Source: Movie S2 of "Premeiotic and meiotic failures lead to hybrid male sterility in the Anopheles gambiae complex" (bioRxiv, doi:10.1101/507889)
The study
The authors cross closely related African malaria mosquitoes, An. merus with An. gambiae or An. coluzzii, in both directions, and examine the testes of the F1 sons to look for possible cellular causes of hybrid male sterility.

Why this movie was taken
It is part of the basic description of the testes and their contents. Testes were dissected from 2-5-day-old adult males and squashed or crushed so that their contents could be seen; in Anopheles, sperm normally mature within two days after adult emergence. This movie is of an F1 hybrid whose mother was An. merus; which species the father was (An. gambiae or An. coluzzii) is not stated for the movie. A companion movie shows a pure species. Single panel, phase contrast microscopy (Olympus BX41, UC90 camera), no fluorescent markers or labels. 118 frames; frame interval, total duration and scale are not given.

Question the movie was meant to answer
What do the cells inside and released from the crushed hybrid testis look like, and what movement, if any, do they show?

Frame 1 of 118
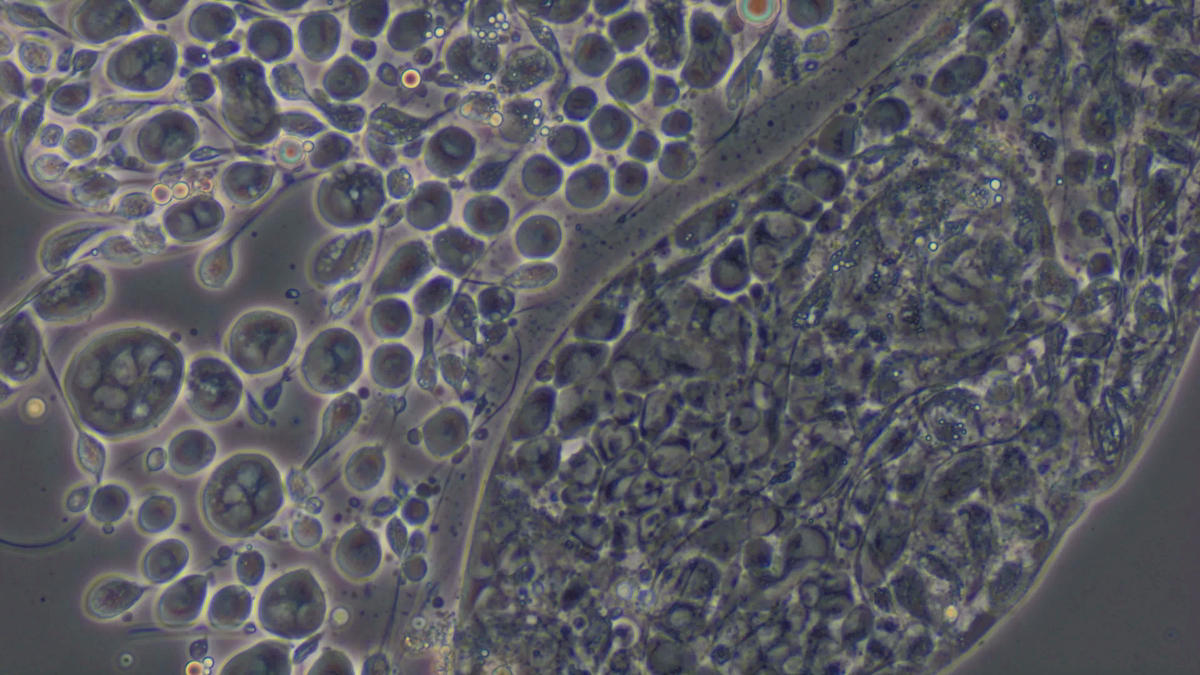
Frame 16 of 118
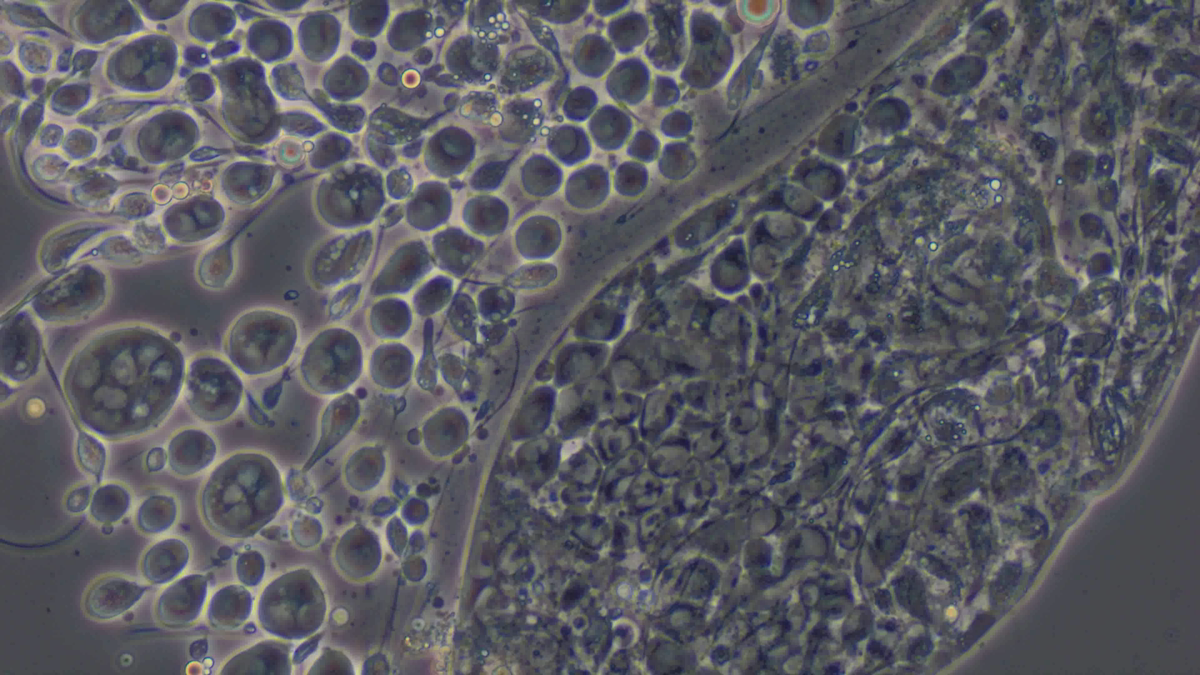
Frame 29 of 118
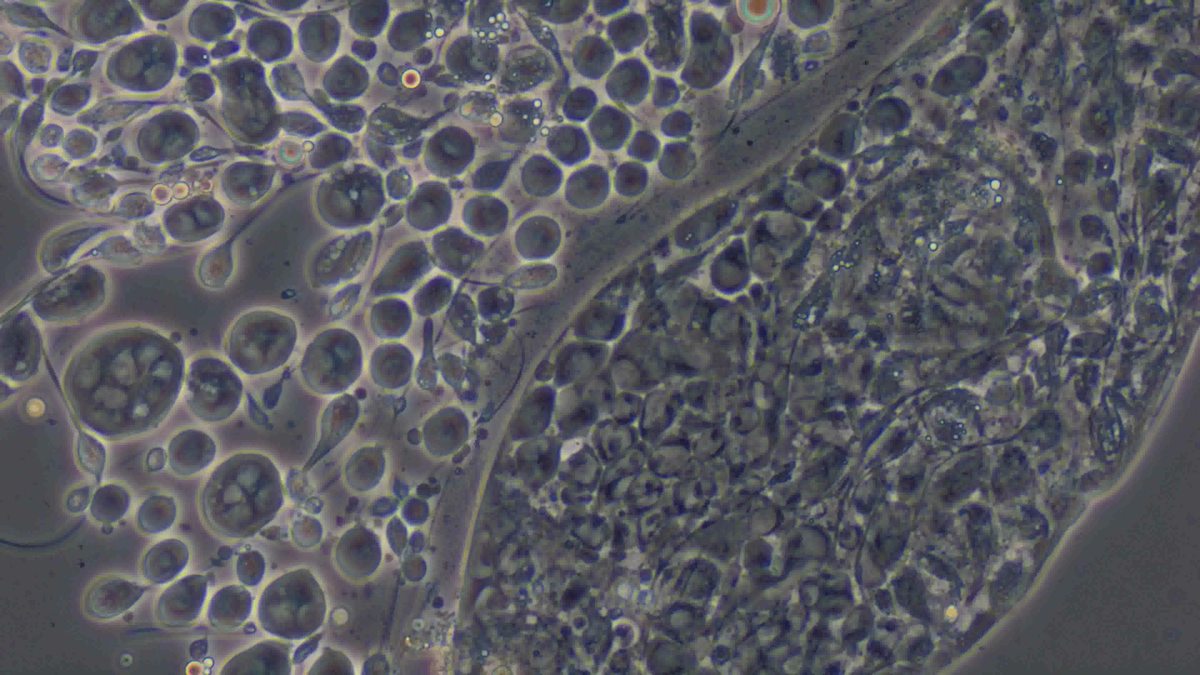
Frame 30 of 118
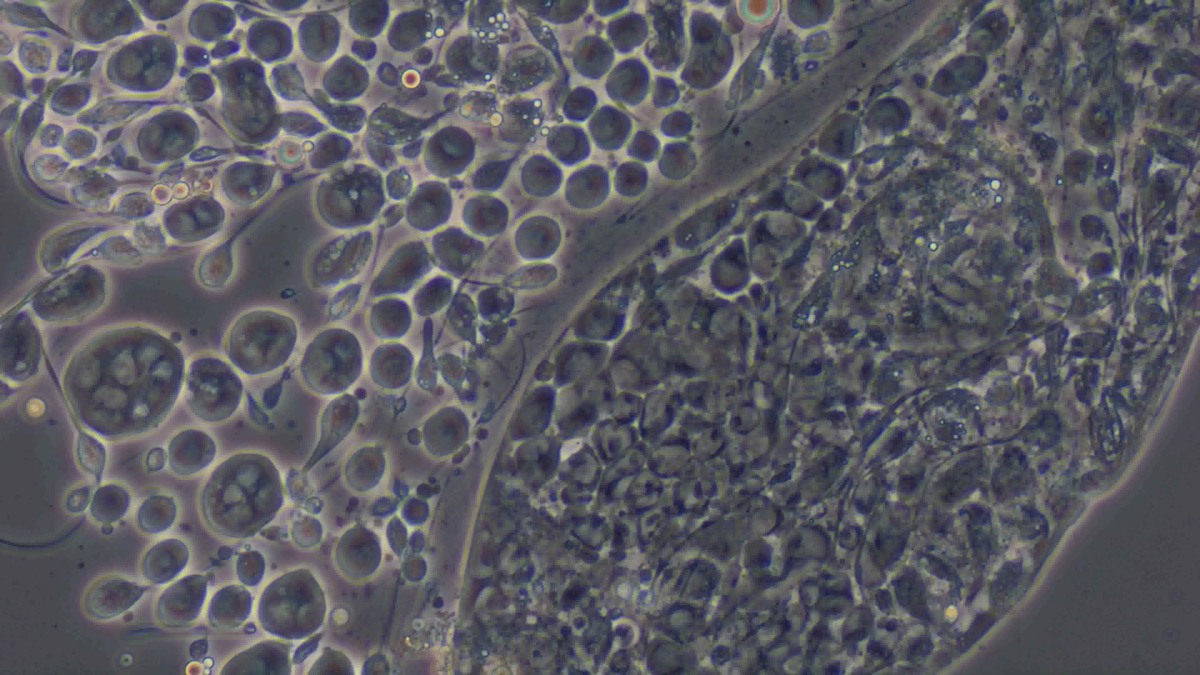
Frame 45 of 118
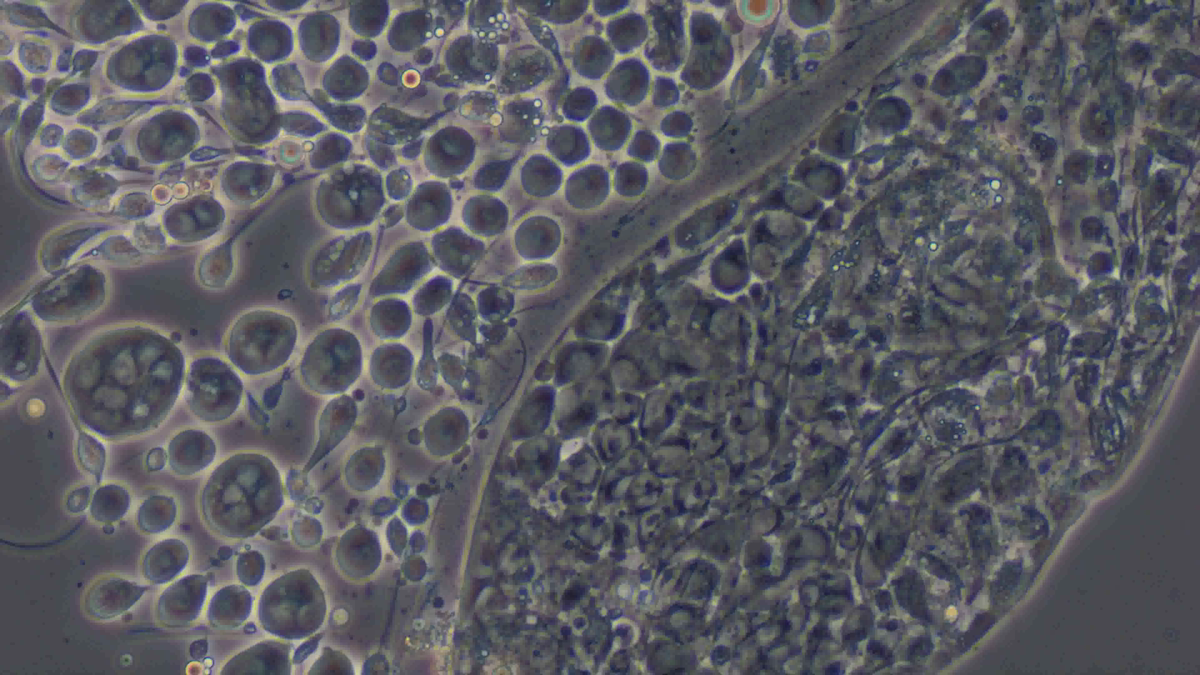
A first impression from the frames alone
Some spermatid-like cells taper into a tail at both ends. Frames: a few cells have a thick body drawn out at both ends, and the shape persists. Established knowledge: a normal spermatid grows one flagellum from one basal body. Inference: a cell that skipped a division could keep an extra centriole and grow a second axoneme, linking a meiotic fault to the abnormal shape. Stretching during the crush, or one end adhering to a neighbour, could look the same.

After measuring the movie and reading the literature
Two-ended hybrid sperm cells: already reported by authors
One loose cell among 21 tapered ones picked out in a crushed hybrid mosquito testis looks drawn out at both ends, but the authors already report two-tailed sperm heads in these hybrids, cite this movie for them, and suggest failed first meiosis as a cause.

The proposed cause cannot be tested here. It needs tubulin, basal bodies and DNA in the same cell, and a rate in pure species. The movie is phase contrast only, and the pure-species movie is too crowded to count.

What is seen is modest. Of 21 loose tapered cells that I picked out, 1 reads as two-ended, 9 as one-ended and 11 cannot be called. The one lies beside the largest compartmented cell, with a body about 50 px long, a long upper process and a short lower taper. It stays the same throughout: its box correlates 0.983 between first and last frame, with about 0.2 px drift. So "a few cells" shrinks to one clear cell.

That cell has weaknesses. Both tips touch neighbours. For about 30 px beside the large cell, the long process is darker than its surroundings on one side only, so I could not prove that it belongs to this body. Stretching, sticking or overlap remain possible.

Figure S1B is better evidence that the shape exists. One cell there has tapered processes from opposite ends, both lying free. But of 10 clear tailed cells in that panel 9 have one tail, with 5 more uncertain. One panel does not bear out the paper's "often", and does not refute it either, since it is one field.

The finding is already in the paper. The Results report nonmotile sperm with large heads and often two short tails from opposite ends, citing this movie. The Discussion says that two-tailed heads can result from impaired meiosis I. Figures 4 and S10 draw such sperm. FISH shows hybrid spermatids with both X and Y, but not tails in the same cells.

Only the centriole step is the first reader's own: the paper's text mentions no centrioles, basal bodies or axonemes. There are precedents. Some spermatids of Drosophila Merlin mutants, which have meiotic defects, contain two axonemes, and a man with an AURKC mutation had multi-flagellated sperm. Against it as the usual outcome, one-tailed cells outnumber two-tailed ones in both counts. A pointed front end is a plain alternative, because hybrid spermatid nuclei are themselves spindle-shaped.

Verdict: one likely two-ended outline in this movie, a shape already reported and explained in outline by the authors, with its mechanism open. The next step is to stain tubulin, centrioles and DNA in gently opened testes and count tails and basal bodies per cell in hybrids and both parent species.

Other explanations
1. Stretching or sticking during the crush. For: both tips abut neighbours, lower taper about 12 px. Against: Figure S1B cell with both ends free, though it too was crushed. About 0.25 for the movie cell.
2. Overlap of a one-tailed cell or loose tail with another body. For: contrast along the large cell is one-sided for about 30 px. Against: arrangement unchanged for 118 frames, which still contact would also give. About 0.2.
3. One true tail and a pointed front end. For: hybrid spermatid nuclei in Figure 2 are spindle-shaped and pointed at both ends; in Figure S1B the cell's two ends are unequal in length. Needs tubulin staining. About 0.35; it overlaps with the best reading, which is about shape only.
4. Intercellular bridge remnant or a somatic cyst cell. Not tested. About 0.1.
The figures overlap and do not sum to one.

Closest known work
Nearest: the source preprint 10.1101/507889 (opened). Same movie, same shape, same proposed link to failed meiosis I. What is left as new is only the untested centriole or second-axoneme step. Its published version PMC6650711 was not in the open collection.
PMC2253521, Drosophila Merlin (opened): mutants with meiotic defects in which some spermatids have two axonemes. Same association; differs in species, no hybrid, and axonemes seen in sections, not at opposite ends.
PMC10494959, human AURKC (opened): one patient with multi-headed and multi-flagellated sperm and a mutation in a meiosis gene.
PMC11603187, An. gambiae x An. arabiensis (opened in part): immotile sperm with partial tails, and in the reciprocal cross enlarged poorly condensed sperm; no two-ended cells in the passages read.
PMC7480394, An. coluzzii x An. quadriannulatus (opened in part): scores normal against abnormal sperm only.
PMC10427639 (opened in part): pure-species profiling, not relevant to shape.

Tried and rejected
Drift and duplicate frames as causes of the shape: rejected. Proof that the long process joins the body: attempted by contrast profile, inconclusive for about 30 px. Count of two-ended cells: 1 of 21, 11 uncertain. Pure-species movie as a rate control: could not be done. Earlier reports of two-ended mosquito hybrid sperm: none found in the open collection, which does not exclude older print.

